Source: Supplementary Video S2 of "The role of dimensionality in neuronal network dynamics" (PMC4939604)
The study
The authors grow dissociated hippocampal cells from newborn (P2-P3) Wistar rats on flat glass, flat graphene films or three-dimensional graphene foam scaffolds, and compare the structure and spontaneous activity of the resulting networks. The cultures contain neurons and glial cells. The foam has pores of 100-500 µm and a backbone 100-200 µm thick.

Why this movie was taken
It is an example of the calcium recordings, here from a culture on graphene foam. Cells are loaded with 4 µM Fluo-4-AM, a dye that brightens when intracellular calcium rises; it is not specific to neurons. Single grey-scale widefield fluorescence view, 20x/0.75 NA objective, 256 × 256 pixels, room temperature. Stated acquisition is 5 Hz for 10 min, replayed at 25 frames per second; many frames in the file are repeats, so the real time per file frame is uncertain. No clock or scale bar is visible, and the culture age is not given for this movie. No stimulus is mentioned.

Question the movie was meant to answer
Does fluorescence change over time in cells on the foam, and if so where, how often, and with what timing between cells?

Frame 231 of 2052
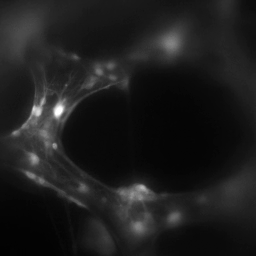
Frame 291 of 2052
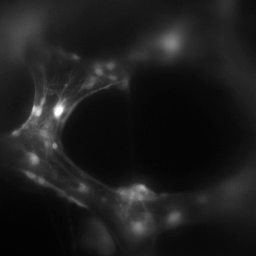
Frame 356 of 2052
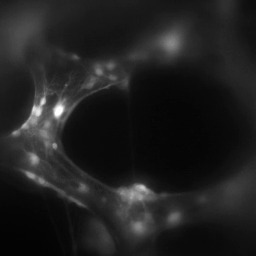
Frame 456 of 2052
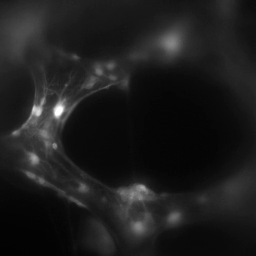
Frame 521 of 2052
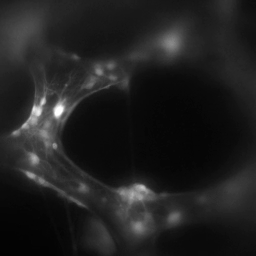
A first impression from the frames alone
One soma amid the assembly is only partly coupled to it and usually peaks just after its bursts. Seen: the soma is clearly raised at 469, 528, 762, 1172, 1523, 1582, 1641 and 1699. By the notes it has about 30 transients up to about 1697, often peaking four to eight file frames after the group (469, 501, 529, 705, 761, 1177, 1521). It also precedes a few bursts (201, 1081, 1325) and fires alone (41, 413, 1581). At 1716 the group is strongly up while this soma is near its surroundings. Established: a Fluo-4 rise reports calcium, not cell type, and both spiking and store release can produce it. Inference: a neuron with its own drive plus late or slowly summating input from the group, an interneuron recruited late, or an astrocyte responding to released transmitter. A late peak may also reflect slower calcium kinetics rather than later firing.

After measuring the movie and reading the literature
One cell tends to follow network bursts late
In one calcium movie of a rat hippocampal culture on graphene foam, a single small cell body was often active on its own, usually brightened sharply a few seconds after the network's synchronous bursts (17 of 23), and did not respond to the last four bursts.

This rests on one cell in one movie; the only other movie is a fixed stack, and neither cell type nor mechanism can be tested.

Seven of seven other regions measured rise with the group within one decoded sample (r 0.82-0.96). A small round soma in the middle of the strut does not. It is local, not saturated and not drifting. It has 39 transients, several before the group wakes near frame 190; 14 of 34 later ones have no burst nearby.

Its timing is nevertheless related to the bursts. Its rises are uncorrelated with group rises at zero lag but correlated 8 file frames later (0.30; shifted maximum 0.20), in both halves and at no other place in the pixel map. With residual group light removed, its steepest rise comes 4-16 frames after the group's in 17 of 23 bursts, against 8.1 by chance (p=0.003). Thresholds from lenient to strict give 18 to 10 of 23, always about twice chance (p 0.003-0.022); a stricter detector gave 11 of 23 (p=0.018). Six bursts are unanswered, and so are all four after frame 1712 (0 of 4).

The first reader's refutation test was whether the lag vanishes at onset. My first foot measure suggested that it might: 8 of 23 coincided and only 7 of 23 were late, no more than chance. Measured alike in soma and group with spill removed, the foot is late in 16 of 28 events (null 10.0, p=0.008) and zero-lag coincidence is at chance. Scattered light and slow kinetics are therefore unlikely for the large rises. The claim that the cell sometimes leads bursts is not supported.

Could bursts silence the cell, which then rebounds? Its light falls on average at burst onset, but not faster than at other times when it is high (p=0.23), so this is not supported. Slow or late input to a neuron fits; a glial response is not excluded. Brief, frequent transients favour a neuron, as the authors describe glial waves as rarer and longer.

Fig. 7a plots four other traces with this burst sequence; its scale bar implies about 0.59 s per file frame and a lag near 5 s. The legend's 10 min would give about 2 s.

The paper reports partly synchronous neurons but no lag; its bins of up to 20 s would hide one, and Fig. S4 gives pooled values only. Ordered recruitment in bursts is known. What is left as new is a single unreplicated late-following cell.

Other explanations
1. Glial cell responding to released transmitter. For: lag of seconds, dye not neuron-specific, about 23% GFAP-positive cells. Against: 39 brief transients, own activity, compact soma, no spread in the lag maps. Not excluded; about 0.3.
2. Burst-evoked inhibition, then rebound. For: soma light falls on average at burst onset (-8.2 and -5.9, near the lower 1-5% of the null). Against: when the soma is already high, it does not fall faster at burst onset than elsewhere (fractional change -0.24 in 17 samples against -0.17 in 79, p=0.23; already-falling samples -0.35 against -0.37), and soma onsets are not fewer than chance at or just before bursts. About 0.1.
3. Slower calcium or dye kinetics with simultaneous firing. Against: foot and 10% levels are late too; at 1113, 1157, 1341, 1377 the soma stays near baseline for two or more samples, then jumps. About 0.05.
4. Scattered light. Against: single-pixel-site delay; spill gain is only 2.8 grey levels per burst and its removal leaves the lag. About 0.02 for the large late transients; it may explain the early feet.
5. Chance alignment. Against: circular shift, jitter, both halves, threshold sweep. About 0.05-0.1.
6. Focus, drift, saturation: under 0.02.

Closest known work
Nearest opened: PMC4939604 (source, same recording): partly correlated neurons, changing assemblies and sparse uncorrelated transients. Left as new: one cell's post-burst delay of a few seconds and its later drop-out.
PMC4815764 (opened at passages): ordered sub-population sequences within bursts of cortical cultures on electrode arrays; same idea of later groups, but spikes within bursts, not a soma seconds later.
PMC12839610 (opened at passages): in hippocampal cultures GABAergic cells respond early and GABA delays the rest by tens of seconds; evoked, not spontaneous bursts.
PMC5407555 (opened at passages): 3D scaffolds raise calcium synchrony; no late cell in the passages read.
Abstract only: PMC3704672 (burst leaders); PMC13171287 (weakly coupled 'soloists').

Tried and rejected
Peak-only lag: rejected (late at foot, 10, 30, 50% levels and steepest rise). First foot measure (8 of 23 at lag 0, 7 of 23 late): not reproduced when soma and group were measured alike and spill was removed. Soma as burst leader: no excess. Burst-onset inhibition: tested, not supported (p=0.23). Scattered light, drift, saturation: rejected. Other cells lagging at +8: none stands out in the map; g2 has a +4 shoulder (0.23) beside a dominant zero-lag peak. Another copy of the movie could not be opened.

